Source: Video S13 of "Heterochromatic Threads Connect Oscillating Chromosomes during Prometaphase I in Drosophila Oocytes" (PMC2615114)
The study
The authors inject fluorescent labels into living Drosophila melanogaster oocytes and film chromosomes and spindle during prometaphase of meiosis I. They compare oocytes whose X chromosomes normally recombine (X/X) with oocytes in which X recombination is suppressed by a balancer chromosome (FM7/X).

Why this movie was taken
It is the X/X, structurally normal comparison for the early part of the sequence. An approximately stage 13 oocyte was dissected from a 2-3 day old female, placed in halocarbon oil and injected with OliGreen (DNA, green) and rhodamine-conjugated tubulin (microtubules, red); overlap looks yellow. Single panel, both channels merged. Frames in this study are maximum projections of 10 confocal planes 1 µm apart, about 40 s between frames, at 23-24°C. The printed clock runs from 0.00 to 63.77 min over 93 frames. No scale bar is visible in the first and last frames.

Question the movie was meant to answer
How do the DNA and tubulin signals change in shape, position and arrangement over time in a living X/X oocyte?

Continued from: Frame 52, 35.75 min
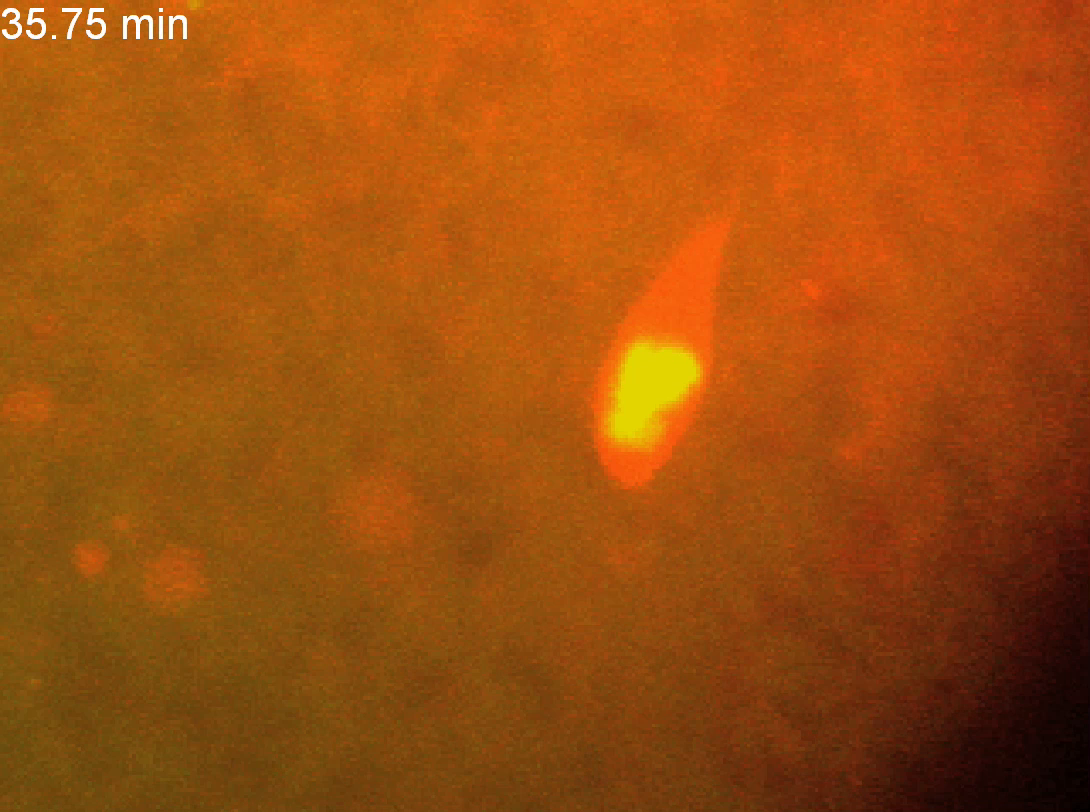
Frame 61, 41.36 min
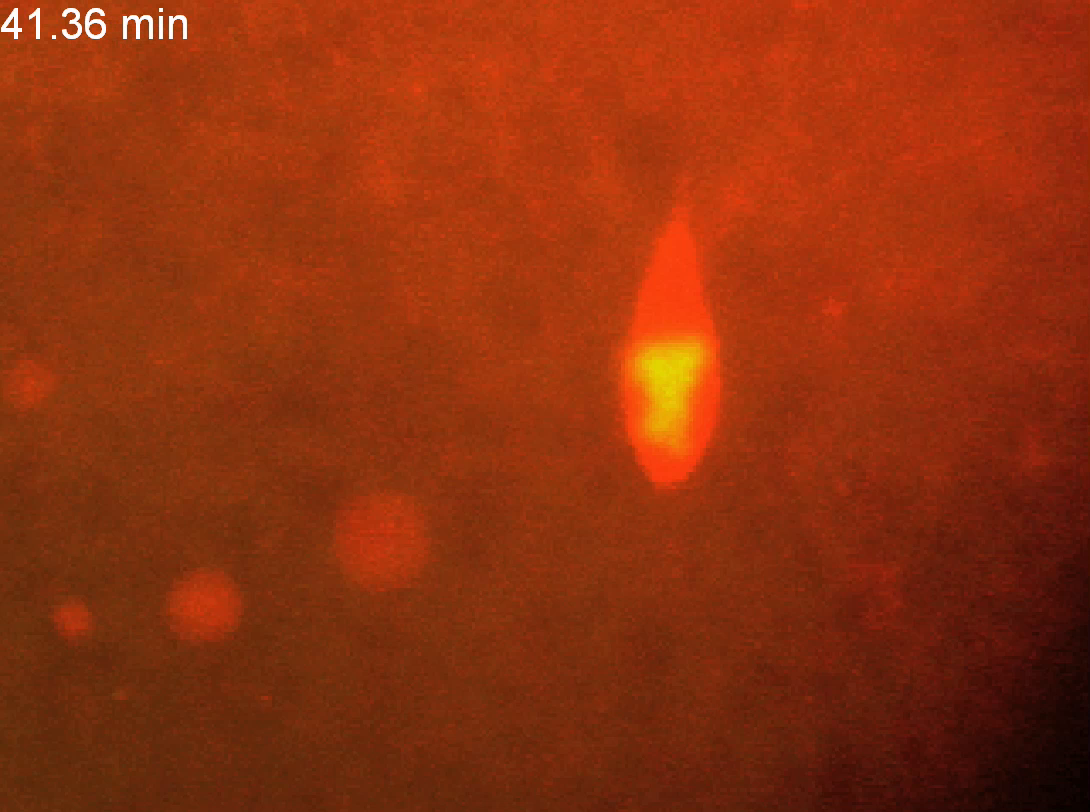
The spindle keeps rebalancing its length while it holds the chromosomes as one linked mass. It shortens by about an eighth by 37.9 minutes, re-extends to well past its starting length by about 40, then settles back to it. Most of the change is in the long tapered half, so the earlier shortening was not a lasting collapse. Microtubule turnover and shifting motor-driven sliding probably drive this, although tilting in depth could mimic part of it. The short pole narrows around 38–40.7 minutes, then looks rounded again, so its focusing remains unstable. The axis swings about 15 degrees, and the chromosomes turn roughly with it, consistent with attachment to the spindle.

The chromosomes keep a broad end facing the long half and a narrower lobe toward the short pole. At 40.65 minutes OliGreen drops abruptly in both chromosomes and cytoplasm, between two frames that carry the same clock time, so the recording was probably restarted with new settings and no DNA was lost. The chromosome signal had been at the top of its range until then, so the uneven density now seen in the wedge was probably hidden before. It suggests several bivalents packed together, with none separated.

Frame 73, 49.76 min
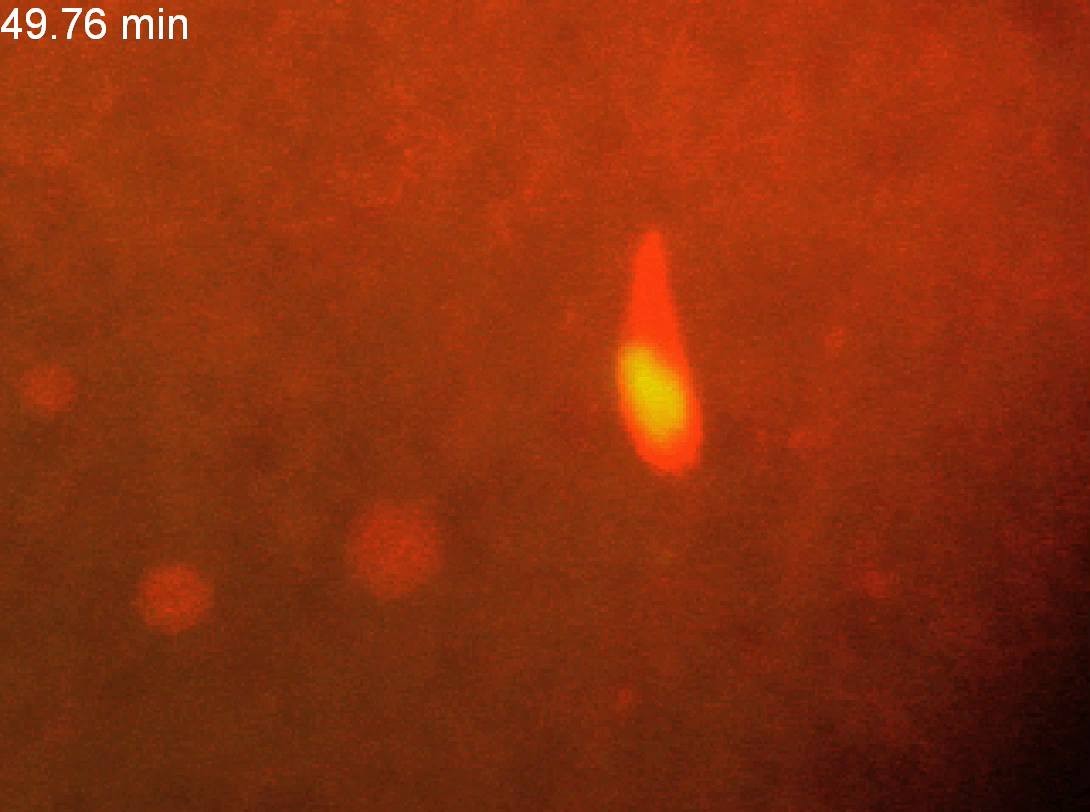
The chromosomes withdraw their lobe from the short pole and rearrange toward the long half while the spindle around them becomes slimmer. The wedge keeps its narrow lobe toward the short pole until about 44 minutes, then the lobe shortens and merges. By 48.4–49.1 the mass is notched into two broad lobes, one of which stretches along a spindle edge into the long half; the notch smooths by 49.8, leaving a tilted oval about one and a half times as long as wide. The first lobe was therefore a reversible excursion rather than the start of segregation, perhaps because links between homologs, or between bivalents, resist poleward pulling. In other wild-type Drosophila oocytes, chromosomes likewise move back and forth along the axis for about half an hour before gathering at the equator (PMC3681601).

The spindle narrows by about a fifth and shortens by roughly a tenth, mainly in the long half, which thins into a slender taper. Tighter bundling or microtubule loss could explain this; rotation about the spindle's axis could also narrow both spindle and chromosomes in projection. The long half swings by 45.6 minutes and ends bent relative to the chromosome-bearing half, with the oval's upper end against one spindle edge. Forces across the spindle are probably still uneven, and the two halves remain unequal.

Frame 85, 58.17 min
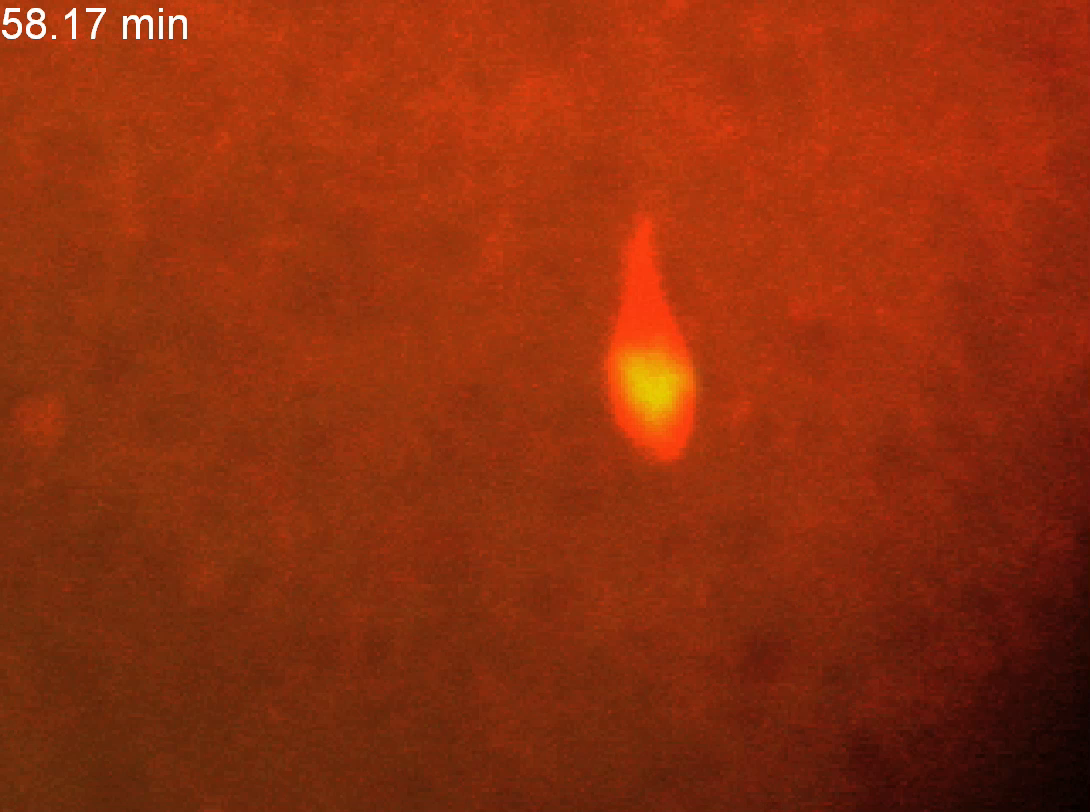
The spindle now keeps a nearly steady length while the chromosomes inside it continue to rearrange. The smooth oval was only a pause: by 51.2 minutes the chromosome mass broadens across the axis, and a blunt corner reaches or slightly overhangs one spindle edge, persisting until about 57. From about 54 to 57.5 minutes the mass also keeps a narrow end pointing toward the short pole, so it becomes triangular, much like the earlier wedge. By 58.2 corner and narrow end have drawn back, leaving a shorter mass with tubulin on both flanks. Bivalents are probably being shifted sideways and poleward as microtubule contacts change, while links between or within them keep the mass together; rotation of an irregular mass about the spindle axis could look similar. Nothing separates, and the reach toward the short pole reverses, so segregation is not evident.

The short pole sharpens around 51–53 minutes, then becomes rounded again, so its focusing remains unstable. The long half keeps its taper but widens near the chromosomes and straightens somewhat, suggesting local bundle rearrangement. The long half stays about twice the length of the other, so stable overall length has not brought symmetry.

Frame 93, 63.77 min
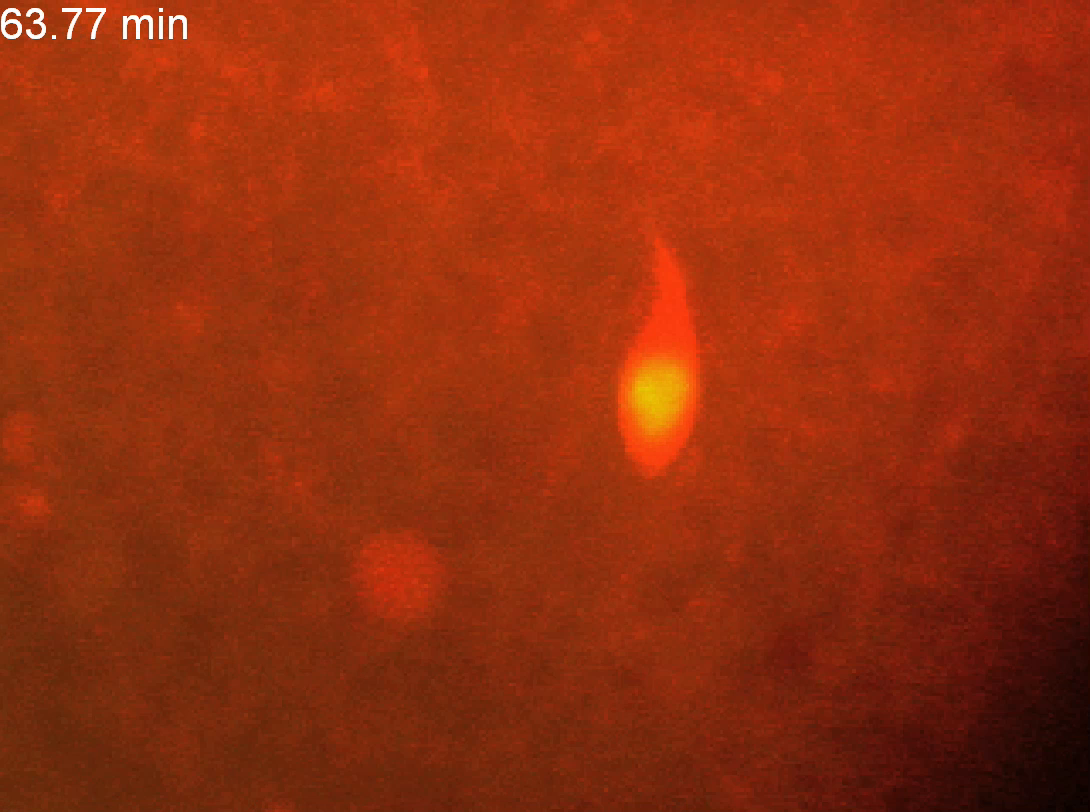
The linked chromosomes make one more brief excursion toward the short pole, then regroup as the spindle's length fluctuates again. At 58.9 minutes a narrow chromosome tongue reaches more than half of the way from the mass's centre to that pole, whose tubulin is notched beside it. By 60.3 the tongue has withdrawn and the pole is rounded again. One or more bivalents were probably pulled poleward and drawn back by links between homologs or opposing forces, though a brief rotation of the mass could look similar. By 63.8 the chromosomes form a smooth, compact oval, still nearer the short pole, with none separated.

The long half sends out a thin tip by 61.7 minutes; the spindle then loses about a fifth of its length by 63.1, leaving a faint tubulin streak beyond the retreating tip, and regains only a little by the end. Its earlier steady length was therefore temporary. Microtubule turnover or sliding probably drives this, although tilting could contribute. The long half ends bent, while the short pole tapers more. This X/X oocyte therefore ends with compacted chromosomes on a bipolar but unequal spindle. It is probably still in prometaphase I: in other fly oocytes, kinetochores become bipolarly attached roughly two hours after envelope breakdown (PMC6719438), about twice the time filmed here since breakdown.

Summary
A Drosophila oocyte builds its meiosis I spindle around its chromosomes without centrosomes. At the start, this X/X oocyte holds its chromosomes in one round karyosome within its tubulin-poor nucleus. Tubulin fills the nucleus, reaching the cytoplasmic level by 7.7 minutes and then exceeding it, so the unlabelled envelope was probably breaking down. By about 13 minutes the border has dissolved and the karyosome begins to lengthen. A microtubule tuft appears on one side of it at 14.7 minutes, tubulin covers it and reaches out opposite by 15.4, and both ends taper by 24.5. From other work, motors such as Ncd bundle and focus such arrays.

From about 29 minutes the chromosomes shift toward the pole that formed first. The spindle repeatedly changes length, one half staying long and tapered and the other short. The chromosome mass becomes lobed, forms a wedge toward the short pole, becomes a tilted oval by 49.8, broadens and reaches toward that pole again (about 54–58.9), and regroups by 63.8. Crossover and cohesion links probably keep it together; no chromosome visibly separates.

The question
The movie answers the descriptive question clearly for one oocyte. DNA goes from a round karyosome (0.00, 7.71 min) to a lobed mass (18.93), a wedge along the spindle (41.36) and a compact oval (63.77), staying on the spindle apart from a corner that overhangs its edge around 51–57 minutes, and ending nearer the short pole. Tubulin goes from mostly excluded from the nucleus, to enriched there, to two arrays at the chromosomes, to an unequal bipolar spindle.

It only partly answers how individual chromosomes behave: bivalents cannot be told apart, DNA signal is saturated until 40.65 minutes, when the recording settings change, and rotation or tilt in projection could mimic some movements. The oocyte is probably still in prometaphase, since metaphase I begins roughly two hours after envelope breakdown in other fly oocytes (PMC6719438). In one FM7/X oocyte of the same study (Video S2) small DNA masses do detach from the main one, but the effect of X recombination needs many oocytes of both kinds.

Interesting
1. Tubulin becomes enriched in the former nucleus before any fibers appear, and assembly begins as that signal falls. Tubulin supply alone may therefore not trigger assembly. Confidence is high for the order, low for the cause. In C. elegans oocytes, excluded organelles suffice to explain the enrichment (PMC11222656). Film labelled envelope, tubulin and an inert dextran together here; if dextran overshoots too, the same explanation holds.

2. The spindle becomes lopsided from about 30 minutes, as the chromosomes move toward the first-formed pole, and ends with one half nearly twice the other. Unequal pole focusing or kinetochore attachment could cause this. Confidence is moderate, because tilt can distort projected length. Measure both halves in three dimensions in many oocytes, with pole and kinetochore markers, and reduce Ncd.

3. Chromosome lobes reach toward the short pole (about 31.5–44 and 54–58.9 minutes), then withdraw. Bivalents may be testing attachments while homolog links pull them back. Other wild-type oocytes also show movement along the axis before chromosomes gather at the equator (PMC3681601). Confidence is moderate for reversal, low for mechanism. Track labelled centromeres of identified chromosomes, and compare oocytes lacking crossovers; persistent separation there would support the links as the restraint.

